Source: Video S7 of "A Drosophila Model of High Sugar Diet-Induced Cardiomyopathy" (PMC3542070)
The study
The authors feed adult flies diets with different sugar content, change the activity of selected metabolic and signalling genes, and measure heartbeat in high-speed optical recordings of exposed hearts. One part uses the heart-specific driver gmh5-GAL4 to knock down GFAT or OGT, enzymes of the hexosamine biosynthetic pathway.

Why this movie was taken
It shows a fly heterozygous for gmh5-GAL4, which by its genotype appears to be the driver-only control for the knockdown flies. The fly was fed a low-sucrose diet (0.15 M sucrose) for three weeks after eclosion. Single greyscale panel, 320 by 240 pixels; no fluorescent marker is mentioned for these recordings. Methods give 100–140 frames per second for capture; the exact rate and the playback speed of this file are not stated, and only about 362 of its 751 frames are distinct. No clock or scale bar is printed, and no label marks the heart's position or orientation.

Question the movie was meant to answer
How does the heart wall move over time in this fly, in rhythm, rate and extent of contraction?

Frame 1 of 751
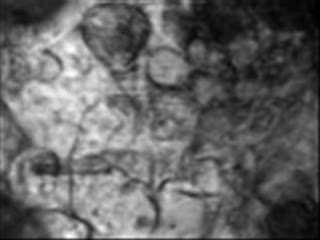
The adult fly heart is a muscular tube along the dorsal midline of the abdomen, built from paired cardiomyocytes that meet to enclose a lumen. Known from other work, their circumferential myofibrils narrow the tube at systole, and relaxation, helped by the elastic matrix and alary muscles that suspend it, reopens it at diastole. Valves and ostia direct hemolymph, and the beat is myogenic: in a dissected, denervated heart, rhythm comes from the cardiomyocytes' own ion channels and calcium cycling.

Here the heart sits exposed among neighbouring tissue. The rounded bodies are probably pericardial or fat body cells, and the thin, dark branching lines are probably tracheae; contrast is unstained tissue density, so these identities are tentative. Wall edges are hard to separate from overlying tissue, and I cannot yet trace both sides of the tube; coordinated motion should reveal them.

The fly carries gmh5-GAL4, apparently without a knockdown construct, and ate low sucrose for three weeks. Its hexosamine pathway, which feeds sugar into O-GlcNAc modification of proteins, should therefore be unmanipulated, making this a reference for rhythm and contraction. One still cannot show whether the heart is in systole, diastole or arrest.

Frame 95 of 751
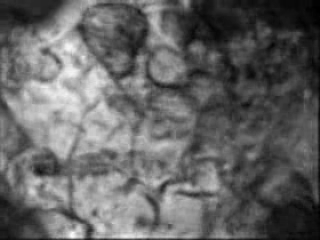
The heart is probably beating repeatedly here, since tissue attached to it is pulled and released many times, which rules out arrest. Strong pulls peak near frames 7, 17, 29, 37, 47, 57 and 69, a fairly even 8–12 frames apart. In each, as at frame 17, the large rounded body, perhaps a pericardial or fat body cell, moves inward by roughly a fifth of its width, its inner end drawn to a point. A nearby curved, probably tracheal, line straightens, while the round body alongside loses its outline, suggesting motion in depth too. The tissue springs back each time, usually within about four frames.

The run then breaks. Near frame 81 a weak pull moves the body only about a third as far and recoils slowly; by frame 95 the tissue is quiet and nearly matches its starting arrangement, with no full contraction since frame 69. A weak beat followed by a pause fits incomplete activation or recovery of the cardiomyocytes.

Tracheal stems farther along barely move, arguing against drift. Repeated pull and recoil favours cardiomyocyte shortening with elastic return, although gut or body-wall muscle is not excluded. I cannot trace opposing walls, so fractional shortening cannot be assigned.

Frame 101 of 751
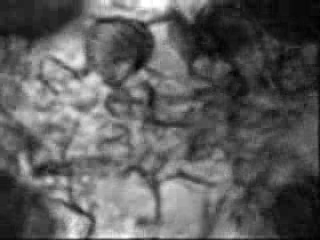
The heart, or muscle attached to it, is probably making a full contraction again after its weak pull and pause, dragging the surrounding tissue inward. The tissue is still at frame 97. By frame 99 the large rounded body tapers into a strand on its inner side, and its small neighbour is distorted. By frame 101 the whole large body has moved inward by about a fifth of its width, exposing clear space behind its outer edge, while the small body's outline has disappeared among dark strands. The pull is therefore complete within two to four frames.

Toward the opposite end, tracheal branches now meet in a Y, but their lower stem and a neighbouring trachea hardly move. This argues for local traction against anchored tissue rather than drift. The appearance of different strands suggests movement in depth, though a focus shift could exaggerate the abrupt last step.

The arrangement matches that of the seven earlier strong pulls, so excursion has returned to its former size. It comes 32 frames after the last strong pull, about three times the earlier spacing, so the rhythm is already uneven. Gut or body-wall muscle remains possible, and without traceable opposing walls fractional shortening stays unmeasured.

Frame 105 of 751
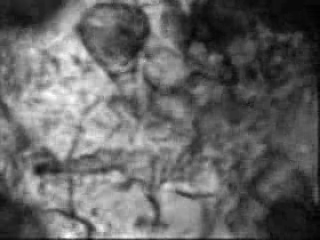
The heart is probably relaxing, letting the tissue it had pulled in spring back outward. The large rounded body has retreated by frame 103 but still tapers into a strand, as it did on the way in at frame 99. It moves farther out and its tip broadens by frame 105, when its small neighbour is clearly outlined again, so recoil is essentially finished within about four frames of the peak.

The tracheal Y on the opposite side moves the other way: its arms sink and its stem bends, while its base stays anchored. The gap between body and arms widens by about a third, so tissue is spreading from a region between them. That fits a tube reopening in diastole under elastic matrix and alary-muscle tension better than drift or a one-sided tug, though gut relaxation could do the same.

Recoil is as complete as after the earlier strong pulls, so the preceding pause left no visible stiffening. The widening is tissue displacement, not heart diameter, since neither wall is traceable.

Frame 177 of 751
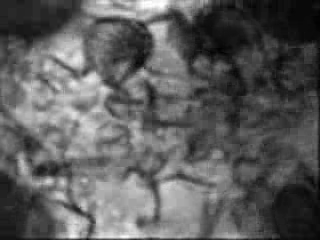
The heart has probably beaten six times since its last relaxation, with uneven timing and one weaker beat. Strong pulls peak near frames 111, 119, 137, 149 and 177, and a weaker one near 157; counting from frame 101, the gaps run from 8 to 20 frames. The near-relaxed tissue at frames 117, 129 and 141 lies between these beats.

Recoil after frame 149 is incomplete: at frames 153–155 the small round body is still blurred and the tracheal arms have not settled. The next pull, near 157, moves the large body only about 70% as far, and the tissue then takes about ten frames to come to rest. An early beat starting from a heart not yet refilled, or before calcium handling has recovered, would look like this. A quiet phase follows.

By frame 177 both sides have closed in fully: the large body is drawn inward, clear space opens behind it, its small neighbour is lost among dark strands, and the tracheal arms rise to rejoin their anchored stem. This reproducible, two-sided pull favours shortening of cardiomyocytes in a tube lying between them over a chance gut or body-wall tug, but the rhythm is irregular.

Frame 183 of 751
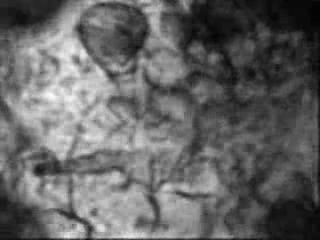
The heart is probably relaxing again, with stored elastic tension springing the tissue back on both sides. By frame 179 the large body has moved most of the way outward and the tracheal arms have dropped, but the body's inner tip is still drawn to a point. By frame 180 that tip is blunt, with its small neighbour sharply outlined, and nothing more moves through frame 183. The gap between body and tracheal junction widens by over a quarter, much as in the recoil at frames 103–105.

Such quick recoil, then a pause, fits cardiomyocytes shedding tension as cytosolic calcium falls, with matrix and probably alary muscles reopening the tube. The repeat strengthens the case for a stereotyped beat over random gut movement. Dark strands seen across the middle during the pull disappear, and a curved edge returns beyond the small body. That edge could be a heart wall, but without a clear opposing wall I cannot measure diameter.

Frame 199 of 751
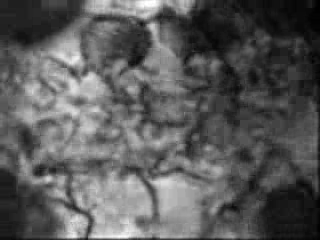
The heart probably rests in diastole through frame 193, then enters another strong contraction. That pause fits cardiomyocytes with low cytosolic calcium waiting for the next myogenic depolarisation, whose calcium rise would then drive rapid shortening. By frame 197 the large body's inner end is smeared and drawn inward, its small neighbour is distorted, and the tracheal arms have begun to rise. By frame 199 the large body has moved inward, leaving clear space behind it; the neighbour is lost among dark strands, and the arms rejoin their still-anchored stem. Both sides are already affected before the peak, which again favours a shared contractile source between them, though gut is not excluded.

This pull follows the one at frame 177 by 22 frames, about twice the 8–12 frames common earlier, so the heart is in a slower stretch. It also builds over four to six frames, whereas the pulls at 101 and 177 took two to four, and the body's end smears rather than tapering into a strand. The contraction may have spread differently this time. The quiet phase, about 12–14 frames, still far outlasts it. Playback speed is unknown, so no rate follows, and wall excursion remains unmeasured.

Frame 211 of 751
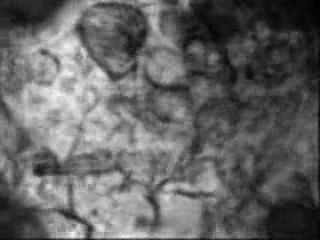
The heart has probably relaxed from the contraction at frame 199 and is settling into diastole more slowly than after the previous beat. In the fast stage, consistent with cytosolic calcium falling and elastic matrix recoiling, the large body and the tracheal arms have each gone about halfway back by frame 201, and the body is nearly out by frame 203. By frame 205 its small neighbour regains its outline, with a curved edge along its inner side.

A slower stage follows. The arms keep sinking until about frame 207–209, so recovery takes eight to ten frames, against about four after frame 177. Through frame 211 the large body stays outward while its rounded inner tip gradually draws to a point, and fine tracheae, including the links to the Y's stem, sharpen. Because the arms actually move, refocusing cannot be the whole explanation; prolonged cardiomyocyte activation, slow filling or viscoelastic settling could be. In the previous two recoils the tip broadened instead, so relaxation and the rest state vary between beats.

No new strong pull occurs, and tube diameter remains unmeasured.

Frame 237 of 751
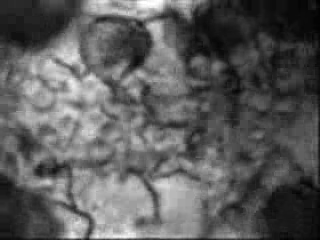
The heart probably completes a full cycle and begins another, contracting at frame 221, relaxing by frames 223–225 and contracting again by frame 237. At frame 215 the large body still has the pointed tip seen at frame 211, which favours settled tension over an early weak tug. Each pull then draws it inward, straightens the curved trachea beside it, hides its small neighbour and lifts the tracheal arms; between pulls, all recoil. Such a cycle fits calcium-triggered cardiomyocyte shortening followed by elastic reopening, though gut is not excluded.

Spacing of 22, 22 and 16 frames from frame 177 to 237 is slower than the 8–12 frames common in the first part of the recording, with longer quiet phases rather than longer pulls. Beating therefore recurs but changes pace, as expected if the time to the next spontaneous depolarisation varies.

The two pulls differ. At frame 221 the body's inner end forms a strand and recoil is almost complete two frames later, as after frame 177. At frame 237 the end smears, as it did at frame 199. The path or depth of contraction may alternate between beats, but body displacement is similar, so no difference in strength is evident.

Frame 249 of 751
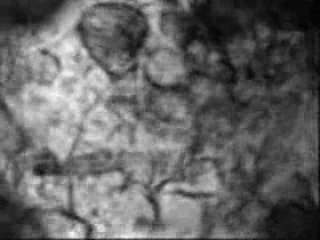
The heart probably relaxes from the contraction at frame 237 and settles into diastole, again in two stages. By frame 239 the large body has sprung most of the way outward and the tracheal arms have dropped, consistent with cardiomyocytes losing active tension as cytosolic calcium falls and stretched matrix recoils.

Finer tissue recovers more slowly. The small neighbour is still vague at frame 241 and outlined by 243; the curved trachea regains its hook by 245, and links to the Y's stem sharpen by 247. A thin oblique trachea also becomes clearer as the large body's tip tapers. This repeats the sequence after frame 199 without a visible inward tug, so slow filling or viscoelastic settling now looks likelier than an early weak contraction, although return into focus could exaggerate the lag.

From frame 245 to 249 almost nothing moves, as expected in a diastolic pause. No new beat begins, and without two traceable walls diastolic diameter remains unmeasured.

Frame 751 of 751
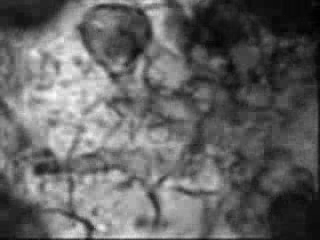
The heart ends in recoil: a strong pull peaks at frame 749, and by frame 751 the large body is outward again and the tracheal arms are low, but its small neighbour and the curved trachea have not regained their crisp shapes.

Since frame 249 it has probably contracted about 36 times, irregularly, with gaps from 6 to about 30 frames. Clusters of closely spaced pulls alternate with quiet pauses, the longest visible rest being frames 509–531. Some pulls are weak or recoil only partly, as at frames 445–449 and 485–489, and fuller pulls follow. Early or incomplete beats and variable pauses fit unsteady pacemaking or calcium recovery in the cardiomyocytes; the image cannot show which.

A different movement occurs near frames 257–269, 333 and 659–671: the large body and its neighbours shift outward beyond their resting places while the opposite tracheal side moves little. Being one-sided, it is probably traction by body-wall, gut or alary muscle, though overfilling is possible.

The tissue returns to much the same rest position each time, arguing against contracture or lasting drift. Rate per second and true wall excursion remain unmeasured.

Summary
The fly heart is a myogenic muscular tube. In other work, calcium-triggered shortening of its cardiomyocytes narrows the lumen, and elastic matrix and alary muscles reopen it. Here the walls cannot be traced, so attached tissue served as an indirect reporter.

The tissue is pulled in strongly about 53 times. Each time the large rounded body, perhaps a pericardial or fat body cell, moves inward while tracheal arms opposite rise toward it on an anchored stem. The tissue converges from both sides on a band between them, as expected for a tube shortening its circumference; gut or body-wall muscle is not fully excluded. A fairly even run (frames 7–69, 8–12 frames apart) ends in a weak pull near 81 and a pause. Uneven beats follow (101–177), then a slower stretch (177–237), then clusters and pauses to the end, where frame 751 catches recoil from a pull at 749. Rest positions return each time, without evident contracture or lasting drift.

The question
Rhythm: this heart beats irregularly. Gaps between strong pulls run from 6 to 32 frames, median 12, with a standard deviation about 42% of the mean. Quiet rests last up to about 22 frames (509–531), whereas a pull takes about two to six. In the same study's wild-type low-sucrose movie, beats come every 10–12 frames with only about 9% variation. Young wild-type hearts in denervated preparations typically beat regularly at 1–3 Hz (PMC5459509). One fly cannot show whether the irregularity comes from genotype, age, diet or dissection, but this recording is a poor example of a steady control rhythm. Rate: about one strong pull per 14 file frames; not convertible to hertz, because playback speed is unknown. Extent: in strong pulls the large body typically moves inward by about a fifth of its width, and the gap to the tracheal arms widens by about a third on recoil. These are displacements of attached tissue, not wall excursion or fractional shortening. The single knockdown recordings cannot settle any effect of GFAT or OGT.

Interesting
1. Two styles of beat occur. In most, the body's inner end tapers to a strand and tissue is back at rest within about four frames (101, 177, 221). In others the end smears and recovery takes eight to ten frames (199, 237). Across the movie, beats shaped more like the second tend to recover later. Contraction could start or travel differently along the tube, or calcium removal could slow. Confidence is moderate for the difference, low for the cause. Cardiomyocyte GCaMP imaged along the tube would test it.

2. Early or weak beats follow incomplete recoil (157), and weak pulls (81, 445–449, 485–489) precede fuller ones. Ectopic beats and long pauses are known to increase with age in fly hearts (PMC4087024), but whether that applies here is a guess. Intracellular recording from several age-matched driver-only flies would test it.

3. Tissue on one side shifts outward past its rest position near frames 257–269, 333 and 659–671, unlike any beat. Body-wall, gut or alary muscle is the likely source. Confidence is moderate. Labelled alary muscle and a labelled heart wall would distinguish these.

